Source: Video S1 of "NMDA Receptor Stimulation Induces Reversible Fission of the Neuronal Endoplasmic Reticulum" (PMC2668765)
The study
The authors examine the structure of the endoplasmic reticulum (ER) in living mouse hippocampal neurons, in primary culture and in slices, and test how it responds to stimulation of glutamate receptors, using live confocal imaging, photobleaching and electron microscopy.

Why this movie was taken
It follows the ER of one neuron through the addition of two drugs. The neuron was transfected to express RedER (DsRed2 with an ER-targeting sequence and a KDEL retention signal), a red fluorescent protein in the ER lumen; only this red signal is shown, with no separate cytosolic marker. Glutamate (20 µM) was added at t = 5 min and MK-801 (25 µM), an NMDA receptor antagonist, at t = 11 min. Single panel, showing dendrites, confocal microscope, 37°C. Scale bar 10 µm. The clock printed in the last frame reads 36.9 min; the first frame has no clock. The file has 286 frames; the caption states 1 Hz, which does not fit the clock, so the frame interval is uncertain.

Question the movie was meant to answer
Does the structure of the ER in the neuron change during the recording, and if so how, and when relative to each drug addition?

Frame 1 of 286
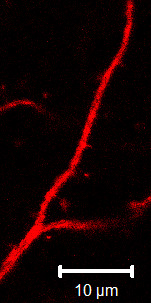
The dendrite's endoplasmic reticulum is at rest as one continuous compartment: RedER, loose in the ER lumen, fills the main shaft without a gap, through the branch point and into the side branch, which fades where it probably leaves the focal plane. In neurons generally, this network of tubules and cisternae runs from the soma into dendrites and some spines. Its shared lumen lets proteins and calcium diffuse over long distances, while pumps load it with calcium and IP3 and ryanodine receptors release it. Individual tubules are too closely packed to resolve here, so the ER reads as a nearly solid cord about 0.8 to 0.9 µm wide above the fork and about 1.2 µm below it. A short spur and a few spots beside the shaft may be ER entering spines, but without a cytosolic marker I cannot assign them.

Glutamate, due at 5 min, should open AMPA and NMDA receptors; depolarization relieves the NMDA receptor's magnesium block, admitting calcium. MK-801, due at 11 min, blocks that open channel, testing whether any ER change needs continued NMDA receptor activity. This frame carries no clock but, as the first, should precede both drugs. I see no beading or fragmentation, so this is the baseline, although one still image cannot prove luminal continuity.

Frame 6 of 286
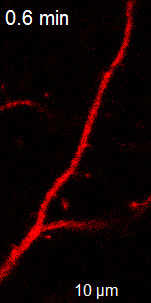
The dendritic ER stays in its resting, continuous form. The clock now reads 0.6 min, well before glutamate, so this is true baseline, and the frame spacing works out at roughly 7 to 8 s rather than 1 s. RedER still fills the shaft, the fork and the near part of the side branch without gaps or beads, so neither the early imaging nor the warm chamber has visibly disturbed the network.

The small RedER spots beside the shaft keep their places, which fits ER anchored in spines or in neighbouring processes better than freely drifting vesicles. The spot near the fork and the process beyond the side branch become slightly more compact while the side branch's far end stays dim, probably from a small focus shift rather than ER remodelling. ER tubules in living cells normally keep extending and sliding, but that motion would be hidden within this tightly packed cord.

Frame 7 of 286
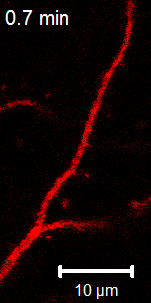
The dendritic ER did not visibly change over these few seconds. At 0.7 min, still more than four minutes before glutamate, RedER fills the shaft, the fork and the near part of the side branch as one gap-free cord, with no beads forming.

The tip of the process beyond the side branch, which had looked more compact at 0.6 min, is diffuse again, and the spot near the fork is slightly dimmer while staying in place. Such a quick reversal fits small focus changes and photon noise better than ER being remodelled or moved, and supports the earlier reading. This sets the resting flicker: after glutamate, a real structural response should exceed these fluctuations and persist over successive frames. Steady RedER shape says nothing direct about luminal calcium or receptor activity, which this marker does not report.

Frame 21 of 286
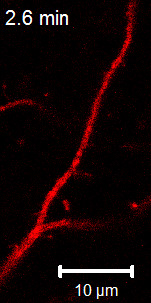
The dendritic ER is still in its resting state two minutes on, with glutamate more than two minutes away: RedER fills the shaft, fork and near side branch without beads or gaps. The shaft dims by about a fifth from the first frames with no change in structure, as bleaching or slow focus drift would do. What this stretch adds is evidence that some spots beside the shaft belong to the same network. A thin thread of RedER leads from the shaft toward the spot above the fork, a faint strand leads out from the shaft's bend toward the spot there, and a fine thread joins the neighbouring process to the spot beside it. These are probably single ER tubules entering spines or short side protrusions, though spine identity still needs a cytosolic marker.

The spot above the fork has also lengthened gradually, to about 0.9 µm. Its ER may be shifting, but the side branch's far part dims while the process beyond it sharpens, so slow focus drift could equally be revealing tubules already present.

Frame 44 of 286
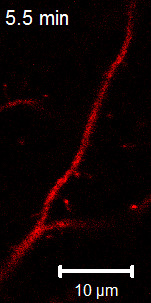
About half a minute after glutamate was due, the dendritic ER is still continuous: RedER fills the shaft, fork and near side branch with no beads or gaps. Glutamate receptors open within milliseconds of binding, so either the drug has not fully reached this dendrite, or calcium entry has not yet built up enough, or for long enough, to reshape the ER. The frames cannot separate these.

RedER in the shaft has dimmed by about another fifth since 2.6 min, but most of this precedes 5 min, so bleaching or focus drift is likelier than a glutamate effect. The fine side structures sharpen over the same period. The thread linking a neighbouring process to the spot beside it stands out at 4.5 to 5.0 min, and the spot above the fork becomes a compact head with a thin tail, probably ER in a spine. The tail points toward the side branch while a fainter spur reaches from the main shaft, so which dendrite this ER belongs to is uncertain.

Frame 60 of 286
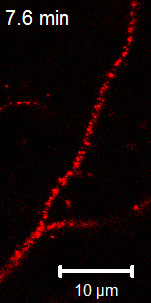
The dendrite's ER breaks up from a continuous cord into a string of beads, the first change well beyond resting flicker, and it does so almost in one step. RedER is still smooth along the shaft at 6.3 min; the neighbouring process starts to bead at 6.4 min, and by 6.6 min, about a minute and a half after glutamate was due, bright beads line the whole shaft about 1.2 µm apart. Most of the shaft's change fits within about 8 seconds, everywhere at once, so a cell-wide signal fits better than a spreading local injury. The gaps then deepen through 7.6 min while the larger beads hold their places. The side branch beads less distinctly, perhaps because it is out of focus. The fine side extensions go too: the thread between the neighbouring process and its spot fades, and the spot above the fork loses its tail and rounds up.

Probably calcium entering through NMDA receptors builds up until ER tubules constrict and pinch apart, gathering luminal RedER into vesicles; this movie measures no calcium, and MK-801 is still to come. Threads too thin to see could still join the beads, which photobleaching would test. The dendrite's path is unchanged, and the fine, crowded beads look unlike coarse dendritic swellings, though only a cytosolic marker could exclude those.

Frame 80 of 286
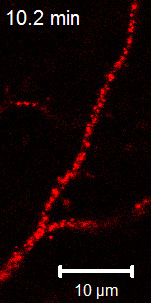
The dendritic ER stays fragmented while glutamate is still present: from 7.6 to 10.2 min RedER remains a string of beads, with neither a return to a smooth cord nor progression to widely scattered vesicles. The fast phase is over, so whatever drives fission and whatever rejoins tubules may now be near balance, or the network may simply be held in its broken form. The larger beads along the upper shaft and just above the fork keep their places, so the fragments are probably tethered to the cytoskeleton, or still joined by threads too thin to see, rather than drifting freely.

RedER dims along the whole shaft, most strongly below the fork, from about 8.4 to 9 min, then recovers as the side branch's clumps sharpen. This fits a passing focus shift, not loss and refilling of the ER, and supports focus as the reason that branch looked less beaded. With MK-801 still to come, this phase shows no clear spontaneous recovery in glutamate, the comparison needed for judging the blocker, but it is short.

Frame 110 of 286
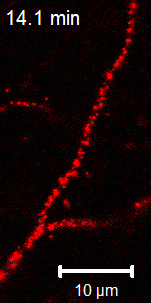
The dendritic ER stays fragmented through the scheduled MK-801 addition at 11 min and for the next three minutes. If anything, it consolidates slowly: between 10.2 and 12.8 min the irregular RedER clumps just above the shaft's bend gather into a compact bead, and by 14.1 min the gaps above the fork are clearer. Membrane probably keeps rounding up where tubules have constricted, although slightly sharper focus could add to the effect, since the spot above the fork also becomes more compact.

MK-801 enters only open NMDA receptors, so with glutamate present it should block quickly once it arrives. The lack of rejoining therefore suggests that stopping the trigger does not immediately reverse the structure. Calcium may still have to be pumped out or buffered, and tubules must then fuse again, in other cells through atlastin GTPases. Slow drug arrival, or calcium entry through voltage-gated channels, could also sustain fragmentation. The beads still keep their order along an unchanged dendrite, well placed for later reconnection.

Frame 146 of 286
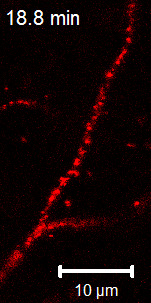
Nearly eight minutes after MK-801 was due, the dendritic ER is still fragmented. Beading along the shaft is as strong as at 14 min, and the deepest gaps are as empty. The one local change is near the fork, where two neighbouring RedER clumps just above it, distinct at 14.1 min, draw together by about 17 min and form one elongated, two-lobed body at 18.8 min. The gap at the base of the side branch stays open, at roughly half the brightness of the branch beside it. The upper shaft and the neighbouring process remain beaded.

With NMDA receptors probably blocked, calcium may be falling, but the ER shows no general response yet. The two clumps may have fused, or simply moved into contact as slow consolidation continues, since fragments pulled together without their gaps filling would look the same. The lower shaft and side branch blur and dim at 18.8 min while spots elsewhere sharpen, so a focus shift could also smooth over small gaps. Real recovery should persist and spread along the sharply focused upper shaft.

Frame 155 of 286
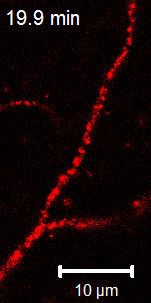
The dendritic ER remains fragmented overall, with short local signs of rejoining. In the stretch just below the upper bend, beads separate at 18.8 min run together into a short, nearly continuous RedER strand by 19.7 to 19.9 min, and the gap at the base of the side branch becomes shallower. Elsewhere the beads remain: shaft-wide beading has not declined, the break just below that strand is among the emptiest in the dendrite, and the neighbouring process is still beaded. If this is repair, it is piecemeal, with neighbouring fragments fusing, or constricted tubules widening, at different places. Keeping the fragments in line would make such short-range repair easy.

The merged body above the fork persists, which favours a real local join there. The strand rests on only a few frames, so it needs to last before it counts as reconnection. The lower shaft and side branch brighten by 19.1 min as the spot above the fork blurs, which fits refocusing rather than ER refilling. Nearly nine minutes after MK-801 was due, the ER has barely begun to reverse a break-up that took seconds.

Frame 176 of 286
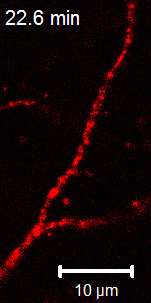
The dendritic ER now shows local rejoining that lasts, but most of it is still broken. The gap in the shaft below the fork partly fills by about 20.8 min and largely stays so, the stretch just above the fork also becomes shallowly linked, and RedER thinly bridges the side branch's base from about 20 to 21 min, weakening again without breaking fully. In the mid-shaft some neighbouring beads merge into larger, longer bodies and a few gaps grow shallower by 22.6 min. Just below the upper bend RedER forms a slender strand.

Against this, the emptiest gaps stay open, including the breaks above and below that strand and the one at the shaft's bend, and the neighbouring process is still a row of beads. Beading along the shaft as a whole has fallen only slightly, more than eleven minutes after MK-801 was due. Fragments are probably fusing with their nearest neighbours, or constricted tubules reopening, wherever membranes already lie close, so beads become fewer and longer before the dendrite is continuous. Visible bridges suggest a shared lumen, but only photobleaching could show RedER exchanging through them.

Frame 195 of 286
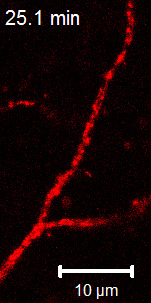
The dendritic ER begins to rejoin along much of its length, most clearly between the shaft's bend and the fork. Separate RedER beads still line this stretch at 23.8 min; its gaps start to fill from about 24.3 min, and by 25.1 min the gap above the large body near the fork is largely filled. Gaps in the mid-shaft fill over the same minute, and the side branch's base becomes better bridged. Beading of the whole shaft, steady until about 24 min, starts to fall here. The large body above the fork remains as a brighter swelling, probably a fragment whose lumen has reopened to its neighbours but whose membrane and trapped RedER have not yet spread out.

The spot above the fork blurs from 23.8 min as the lower shaft thickens, so focus drift exaggerates the smoothing, although the small strand beside the bend stays distinct. Recovery is also uneven: the strand below the upper bend is a short rod with a clear gap above it, the break below it has only begun to fill, and the neighbouring process is still beaded, fourteen minutes after MK-801 was due.

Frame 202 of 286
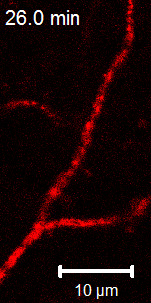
The dendritic ER continues to rejoin, now in the upper shaft. The break below the bead at the upper bend fills to almost half the brightness of its flanks by 25.6 to 26.0 min, gaps higher up also fill, and the gap above the short rod becomes faintly spanned, as expected if neighbouring membranes fuse or narrowed tubules refill. RedER also runs along the side branch as an almost unbroken cord, farther from the fork than before.

Much of the other change is probably focal: the spot above the fork fades, the shaft beside it dims and spreads, and more of the neighbouring process and side branch comes into view. Even so, the side branch sharpens without resolving into separate beads, which supports real continuity there. The body above the fork remains a distinct brighter swelling, so its RedER has not fully evened out, fifteen minutes after MK-801 was due. How much of the shaft's smoothness survives sharp focus cannot be judged from these blurred frames.

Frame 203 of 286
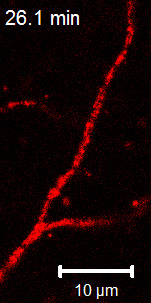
The dendritic ER did not visibly remodel in these few seconds. A jump back into focus instead provides a useful test of its recovery. At 26.1 min the spot above the fork and several small spots reappear together, while the far side branch dims, as expected if the focal plane moved rather than the ER.

With the main shaft now sharp, RedER still spans most of the mid-shaft, the upper bend and the thin stretch into the fork, and beading is only about half of what it was above rest. Much of the reconnection therefore cannot be blur filling in gaps. The ER is not fully restored, though: the swelling above the fork resolves into two adjoining enlargements, the strand narrows to faint necks at the shaft's bend and just above the rod at the upper bend, and the neighbouring process is still lumpy. These are probably former fragments that have rejoined without yet evening out their membrane and lumen, or tubules that remain partly constricted. The broad, smooth look of this stretch at 26.0 min was largely defocus.

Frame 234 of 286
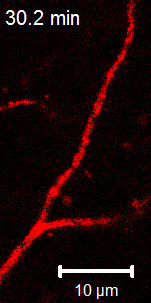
The dendritic ER now comes close to its resting form, with rejoined fragments evening out into a continuous cord. Below the fork, the narrowing seen at 26.1 min persists to about 28.0 min, then largely fills. The faint neck at the shaft's bend thickens by about 28.9 min, and the upper shaft, still knobbly at 27.4 min, is largely smooth by 29.5 min, apart from a dip near the upper bend. The neighbouring process, beaded until about 28 min, also becomes a slender, smooth strand by then, so recovery reaches it as well, but later than the main shaft.

With new connections made, constricted tubules are probably widening, letting membrane and RedER redistribute; the fork and side branch's base now join broadly. The spots near the fork dim and the whole shaft brightens at about 28.1 min, so a focus shift exaggerates that thickening, but the neighbouring process stays sharp as it smooths. One swelling above the fork remains, so recovery is nearly but not fully complete, nineteen minutes after MK-801 was due and far slower than break-up.

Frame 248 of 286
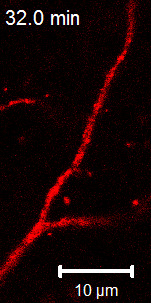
The dendritic ER holds its recovered form, with little further change. The swelling above the fork, still rounded at 30.2 min, looks longer from about 30.4 to 30.8 min and tapers into the shaft on both sides, but it stays about as bright relative to the neighbouring shaft, so its RedER has not clearly spread out. The slight neck below the fork is still there. Membrane and RedER are probably redistributing slowly through lumen that has already reopened, a finishing step rather than new reconnection.

The spots beside the shaft sharpen again, and near 32 min the whole shaft and the side branch's base dim, which fits a focus shift. The shaft remains free of beads through it, so defocus alone cannot explain the continuity. A faint strand again leads from the shaft's bend toward its nearby spot, as at baseline, so ER probably still reaches into that side protrusion. No break-up recurs, twenty-one minutes after MK-801 was due.

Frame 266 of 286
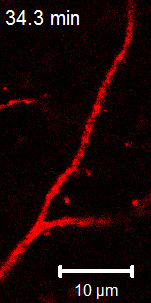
The dendritic ER stays continuous, and its last unevenness lessens. RedER dims along the whole shaft between about 32 and 33 min and brightens again at 33.1 min. The side branch's base follows the same course, thin and dim at 32.7 min and broad again by 33.1 to 33.5 min, as it already was at 30.2 min. A change shared by shaft and branch is more likely a small focus shift than tubules parting and rejoining at the junction, even though the spot above the fork stays sharp; the spot just below the fork does soften.

The swelling above the fork still stands out at 33.4 min and then merges into a more even cord by about 33.7 to 34.3 min, and the necks at the shaft's bend and below the fork are shallower than before, so membrane and RedER are probably still spreading through reopened lumen. The upper shaft and neighbouring process remain free of separate beads. This stability, twenty-three minutes after MK-801 was due, suggests that fission no longer competes effectively with fusion.

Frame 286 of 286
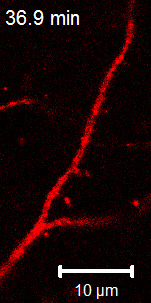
The dendritic ER ends the recording nearly as it began, as one continuous cord. RedER spans the upper shaft, the fork and the side branch's base without beads through 36.9 min, nearly 26 minutes after MK-801 was due, and the shaft's unevenness has fallen most of the way back to its resting level. The last swelling above the fork is now only a slight widening, probably as membrane and lumen even out, and a shallow dip persists near the upper bend. The side branch dims while the spot above the fork sharpens, which fits a small focus shift. The spots near the fork and bend persist, so ER probably remains in these side protrusions, but the fine thread that joined the neighbouring process to its spot before glutamate does not reappear, so the finest extensions may not be restored.

Over the whole movie, the ER broke up in seconds, about a minute and a half after glutamate was due. It rejoined at a few places from about nine minutes after MK-801 was due and along most of the shaft only from about thirteen. Such extensive repair suggests a reversible response rather than lasting damage. The phase in glutamate alone lasted only about four minutes after break-up, so this cell cannot show whether recovery required the blocker, and luminal continuity remains inferred without photobleaching.

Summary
The ER of a neuron normally runs through its dendrites as one shared lumen, which lets proteins and calcium spread over long distances. RedER filled this dendrite as a gap-free cord at rest, and still did at 6.3 min, more than a minute after glutamate was due. Between 6.4 and 6.6 min the ER broke into beads about 1.2 µm apart, along the whole shaft nearly at once and in the neighbouring process too. Calcium entry through NMDA receptors probably drove tubules to constrict or divide, but no calcium was measured. The beads persisted in glutamate and, with their overall strength almost unchanged, for about thirteen minutes after MK-801 was due at 11 min. Within that time a few neighbouring fragments joined, mainly near the fork from about 20 to 21 min. From about 24 min gaps filled along most of the shaft; beading was half gone by 26 min and mostly gone by 33 min. The neighbouring process stayed beaded until about 28 min. Remaining swellings and necks then evened out, and by 36.9 min the ER was nearly as smooth as at the start, probably through membrane fusion or reopening of narrowed tubules.

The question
Yes: the ER changed from continuous to beaded, then back. Beading began about a minute and a half after glutamate was due (smooth in frame 44, beaded in frame 60) and persisted through frames 80, 110 and 146. Local rejoining appeared roughly nine to ten minutes after MK-801 was due (frames 155 to 176), general rejoining about thirteen minutes after (frames 195 to 203), and it was nearly complete by frame 286. Continuity survived a return to sharp focus at 26.1 min, so it is not blur. The movie answers whether, how and when clearly, within the limits of focus drift and scheduled drug times. It answers cause only partly: one cell, no glutamate-only control of equal length, and no calcium signal. Beading suggests fission, but it does not itself show that the lumen is cut. The study's two photobleaching movies support this: in an untreated slice neuron the bleached RedER regained about 63% of its loss in 83 s, but only about 13% in the same time after 100 µM glutamate. Those are two other cells, bleached to different depths, at a higher dose.

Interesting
Break-up was abrupt after a delay and nearly synchronous, whereas repair was slow and piecemeal. Fission may need a calcium threshold, while fusion proceeds locally. I am confident of the timing difference, less of the threshold, because drug arrival is unknown. Imaging calcium with RedER during graded glutamate pulses, and depleting atlastin, which in other cells fuses ER tubules and keeps the network from fragmenting (PMC5021524), would test this.

Fragments kept their order and many kept their places for more than fifteen minutes, so the cytoskeleton or unseen membrane threads may hold them ready for repair. I am fairly sure of the order, unsure of the tether. Depolymerizing microtubules or actin, electron microscopy of beaded dendrites, and photobleaching single beads would separate these.

RedER spots beside the shaft persisted through beading, but as it began one lost its tail and another its connecting thread, which did not visibly return. ER in spines may survive while its link to the shaft ER is cut, perhaps for longer than the shaft itself is broken. My confidence is low, because focus shifts, the threads are faint and spine identity is unproven. A cytosolic marker, z-stacks and photobleaching of spine ER would test it.

